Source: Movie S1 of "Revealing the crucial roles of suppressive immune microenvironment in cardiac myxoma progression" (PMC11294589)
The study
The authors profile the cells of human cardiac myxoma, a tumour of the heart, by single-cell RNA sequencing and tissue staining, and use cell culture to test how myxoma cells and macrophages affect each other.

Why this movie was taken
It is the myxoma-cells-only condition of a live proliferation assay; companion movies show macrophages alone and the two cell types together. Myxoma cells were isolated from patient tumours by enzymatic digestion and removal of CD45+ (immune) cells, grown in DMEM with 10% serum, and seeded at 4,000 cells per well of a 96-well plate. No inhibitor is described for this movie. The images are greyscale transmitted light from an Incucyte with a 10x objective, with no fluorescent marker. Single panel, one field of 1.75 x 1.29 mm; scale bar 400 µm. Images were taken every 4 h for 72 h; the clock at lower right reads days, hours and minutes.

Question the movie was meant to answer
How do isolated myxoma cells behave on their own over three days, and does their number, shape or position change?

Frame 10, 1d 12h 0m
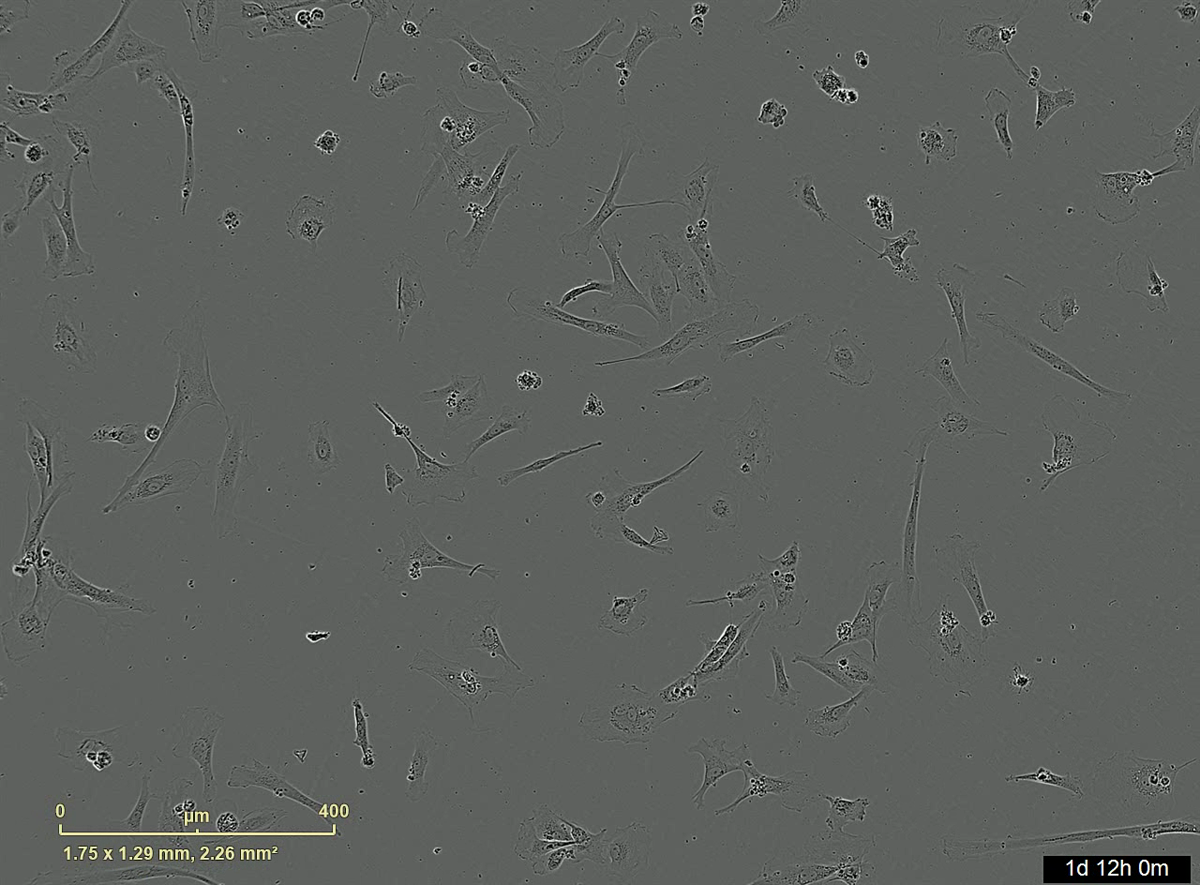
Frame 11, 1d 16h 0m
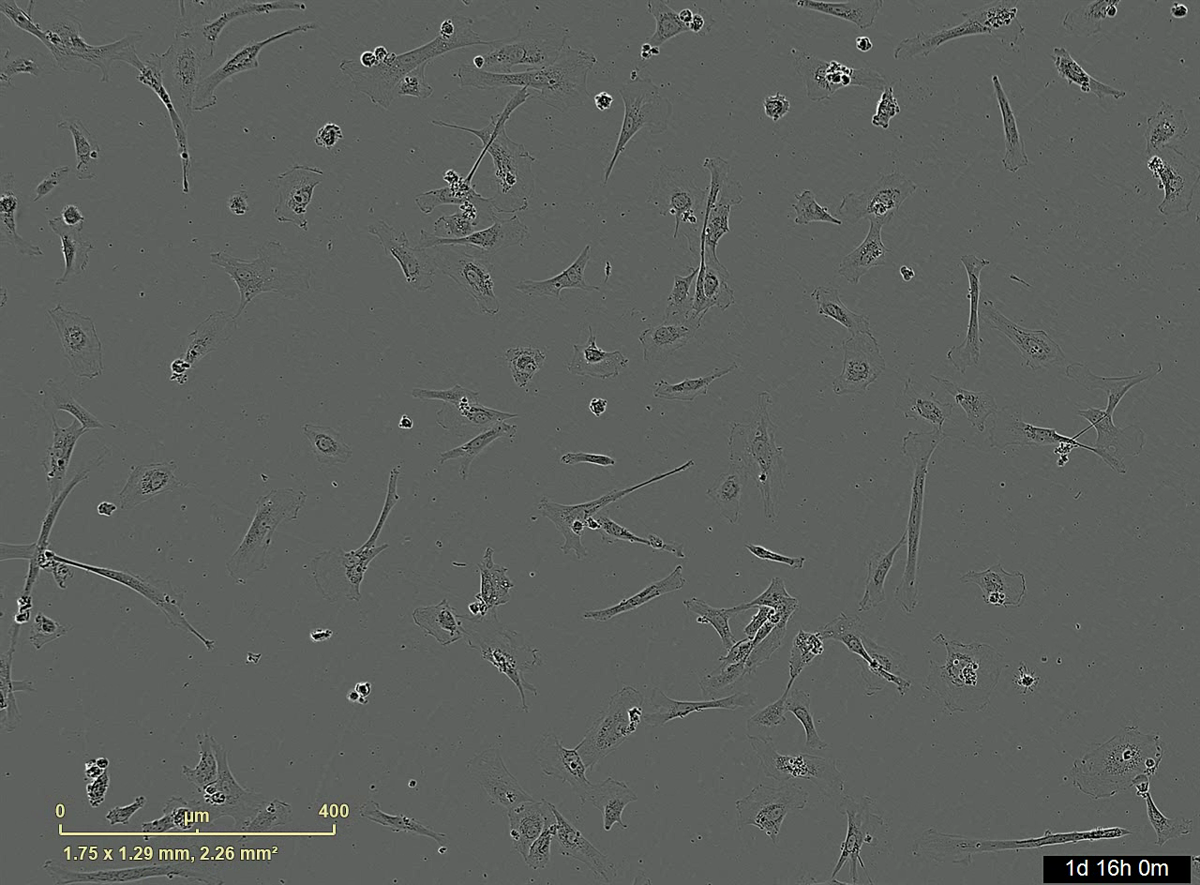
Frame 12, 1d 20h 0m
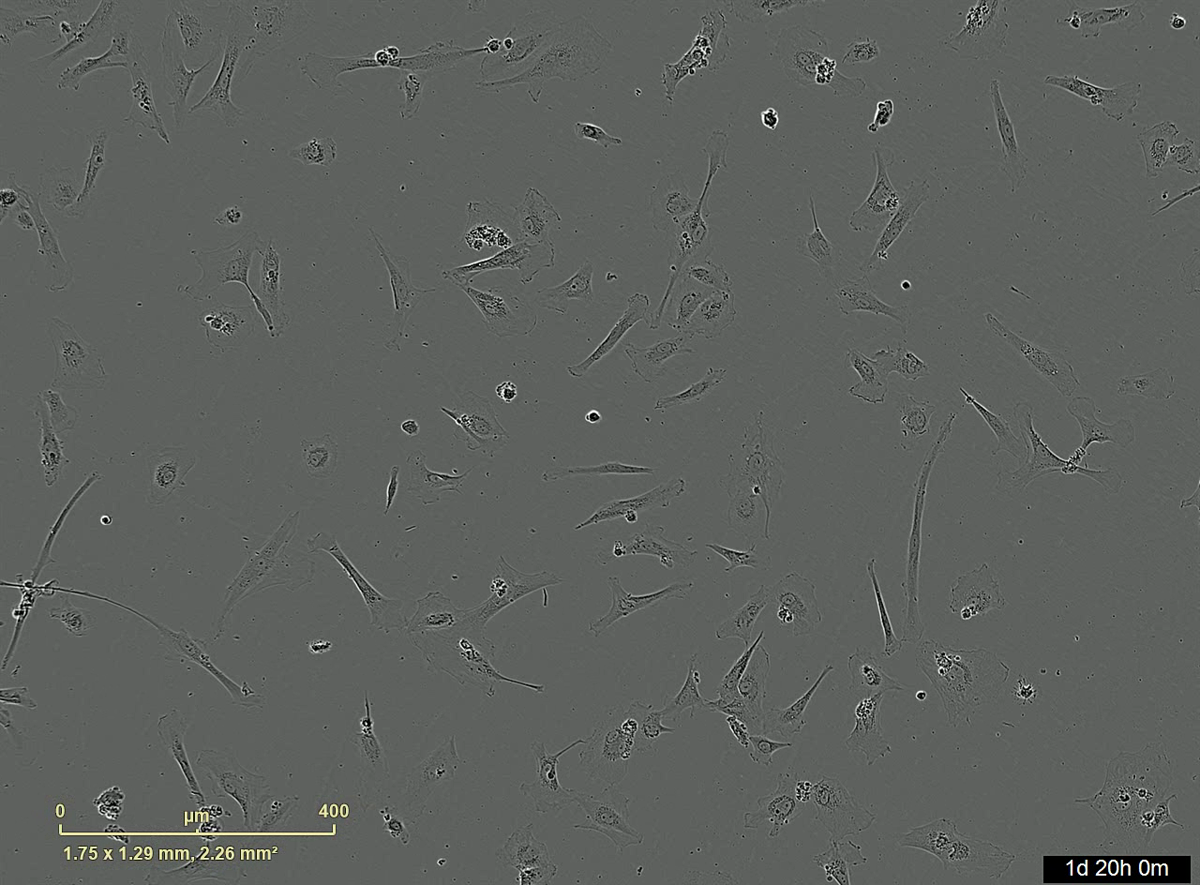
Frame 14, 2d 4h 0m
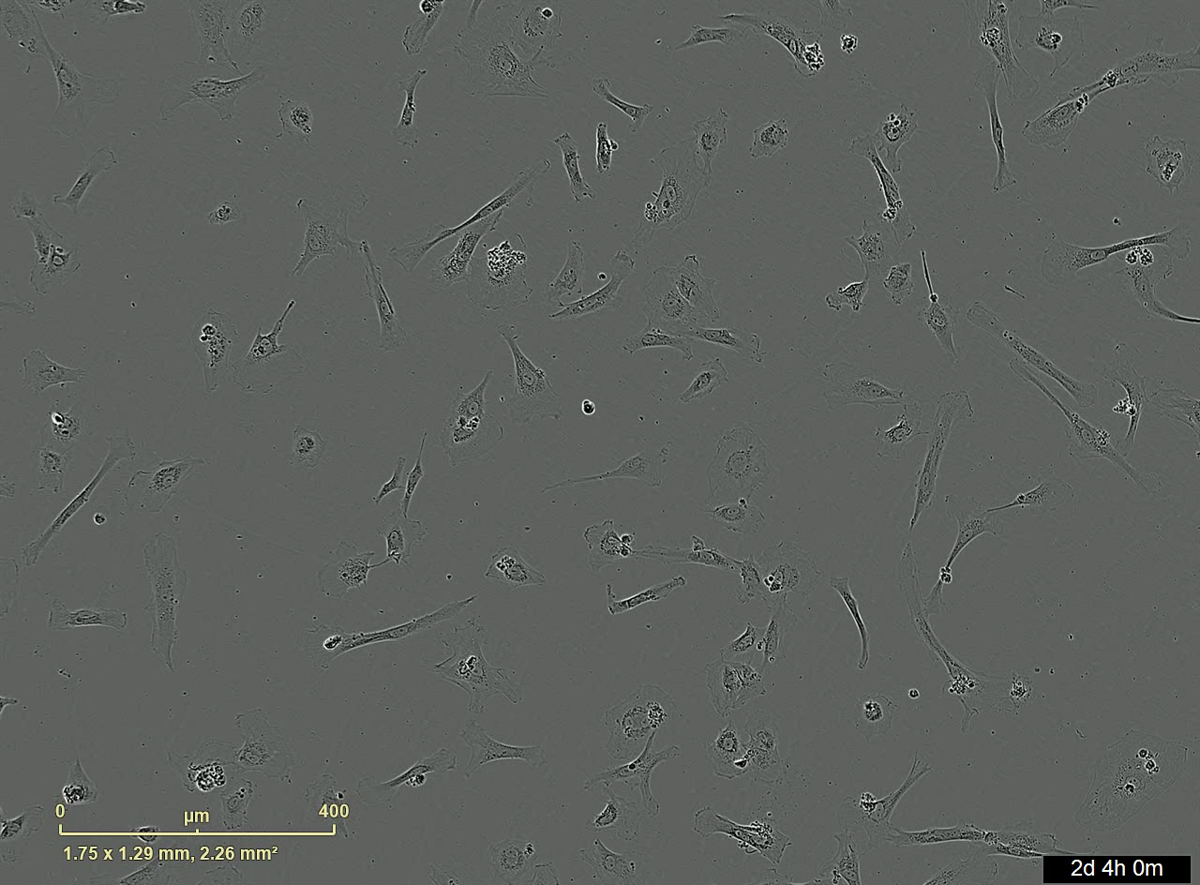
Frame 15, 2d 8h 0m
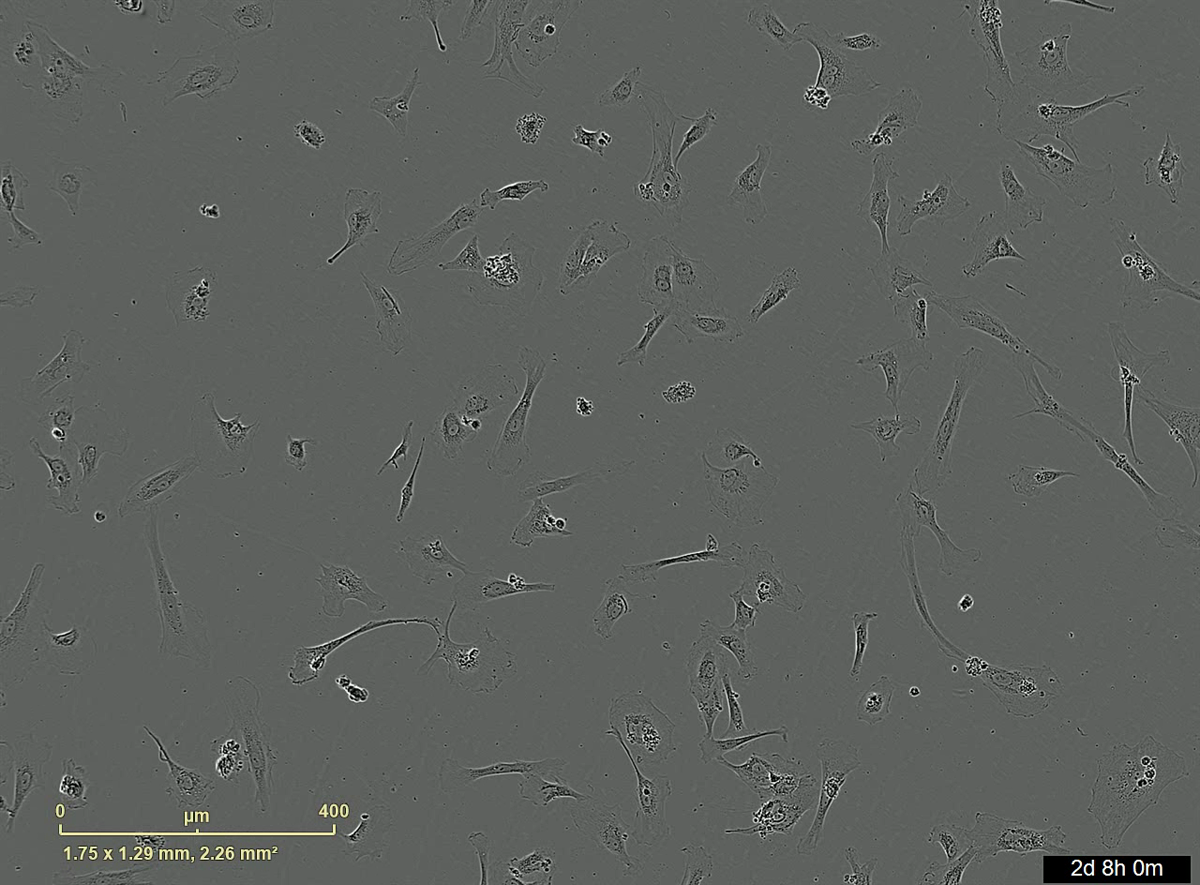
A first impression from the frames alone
Migrating myxoma cells reach collapsed neighbours and carry them. Seen: a stellate cell shrinks to a compact refractile body by 1d 12h, which stays put until 2d 0h. At 2d 4h it lies on a passing spindle, which later still carries a refractile body. A granular cell immobile since 0 h becomes a spiny body, is reached by a broad front at 2d 4h and moves nearly 40 µm with that cell by 2d 12h. Two similar sequences in one field make chance overlap less likely. Established: mesenchymal cells such as fibroblasts can engulf apoptotic cells. Inference: CD45-depleted myxoma cells may do some clearance themselves, which would matter for how they share that task with macrophages. Sticking to the cell surface would look the same here, and neither death nor uptake is labelled.

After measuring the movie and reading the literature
Heart-tumour cells pick up and carry dead-looking neighbours
In a film of heart-tumour (myxoma) cells, two shrunken, dead-looking cells lay still until a crawling cell reached them and then moved with it, as did seven smaller pieces of debris, but the film cannot show whether they were swallowed or only stuck to the outside.

Not testable here: whether carried bodies are inside the cells, whether they are dead, and what the carriers are. There is no dye, z-stack, inhibitor or lineage stain, and images are 4 h apart.

Within those limits the observation stands. On the right, a disc-shaped cell contracts to a spiny remnant by 32 h. With stage drift removed, it moves less than 1 µm per 4 h until 52 h, when a neighbour's lamella reaches it. It then moves 14 and 22 µm, about 35 µm net by 60 h, and stays on that cell to 72 h. At lower left, a stellate cell becomes a compact body that lies still from 36 to 48 h and shifts 27 µm when a spindle covers it at 52 h; its identity before 36 h and after 56 h rests on the eye. So the whole sequence is seen twice, once strongly.

Smaller inert bodies do the same. By eye, 7 more were still, then touched, then left with or beside the cell, making 9 in this field. About 7 are ambiguous, and 1 was left behind after contact. Of 19 fixed specks that a cell visibly crossed, 18 were gone afterwards and 1 is unclear; 8 of 51 never-crossed specks were also lost (not audited).

Some evidence went against me. My automated contact table looked strong (15/22 against 4/25), but 6 of the 15 'moved bodies' were living cells that had rounded and re-spread, so I withdraw it. The same frames warn that a bright granular ball is not necessarily dead; event 2 is safer because of its spikes and 20 h of stillness. Carried bodies keep their contrast and show no shrinkage trend, and specks are swept as well, so surface sticking explains everything seen about as well as uptake does. I put engulfment of at least one body at 0.45. Macrophage contamination is unlikely from cell shape but unstained. The co-culture and macrophage movies cannot test carriage, because macrophages resemble debris.

The source text and Fig. 6 do not report the behaviour; Supplementary Fig. 8g-h could not be displayed. The nearest paper opened says cardiac myofibroblasts engulf dead cells, and marrow stromal cells do so too. What is left as new is carriage of remnants in a culture of myxoma cells, one field, mechanism untested: a new case of a known kind and of modest interest.

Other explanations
1. Sticking to the cell surface and dragging, no uptake: about 0.5 as the whole story. For: preserved halo, edge position, specks removed as well. Against: nothing decisive.
2. Chance overlap or stage drift: <0.04 for event 2, about 0.1 for event 1. Against: drift-corrected stillness followed by co-movement.
3. Carriers are residual macrophages: about 0.05. Against: long spindles or broad flat cells, mostly unlike the small round cells of S2, although S2 also has some elongated cells. Not stained.
4. Bodies are living rounded cells. Serious in general: several bright or granular round objects in this movie re-spread into living cells within 4-8 h. About 0.15 for event 1 and 0.07 for event 2, which were still for 12 h and 20 h without re-spreading, event 2 with retraction spikes.
5. The original body was swapped for another between 4-h frames: possible for event 1 from 56 h; unlikely for event 2, followed in every frame.

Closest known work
Nearest opened: PMC8306806 (opened), a review stating that cardiac myofibroblasts engulf dead cells using MFG-E8 (primary study not opened). Same: cardiac mesenchymal-type cell handling dead cells. Differs: infarct myofibroblasts, engulfment reported there. Left as new: only the cell type, and only as carriage, not uptake.
PMC10349065 (opened): marrow mesenchymal stromal cells engulf dying neutrophils and thymocytes, with z-stack imaging; different cells and cargo.
PMC12528690 (opened): adherent apoptotic cells retract and leave a footprint marking the site for phagocytes; resembles event 2's spiny remnant, but phagocytes are macrophages.
PMC12433983 (opened): myxoma CD47-SIRPa limits phagocytosis by immune cells; myxoma cells as phagocytes not treated in the passages read.
PMC5712531 (abstract only): fibroblasts long known to engulf apoptotic cells.
PMC4609350 (abstract only): homotypic cell-in-cell events in other tumours, hardly any apoptotic.
Searches for myxoma-cell phagocytosis returned no match; the search covers open titles and abstracts only.

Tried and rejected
Withdrawn after audit: the 15/22 vs 4/25 contact table (6 of the 15 are living cells) and its unaudited co-culture version. Not used: fraction of bodies 'attached' (80-95% vs 23-38% at random spots), because the detector also picks nuclei; free-body counts (23 at 0 h, 5-15 later), which do not fall steadily. Phase-correlation drift and a +/-20 px speck search (fails at 64-72 h) were replaced by the wider search. Digestion (falling size or halo): no clear trend. Greater speck loss in S1 than S2 is not read as better clearance: cell size, speed and specks differ.

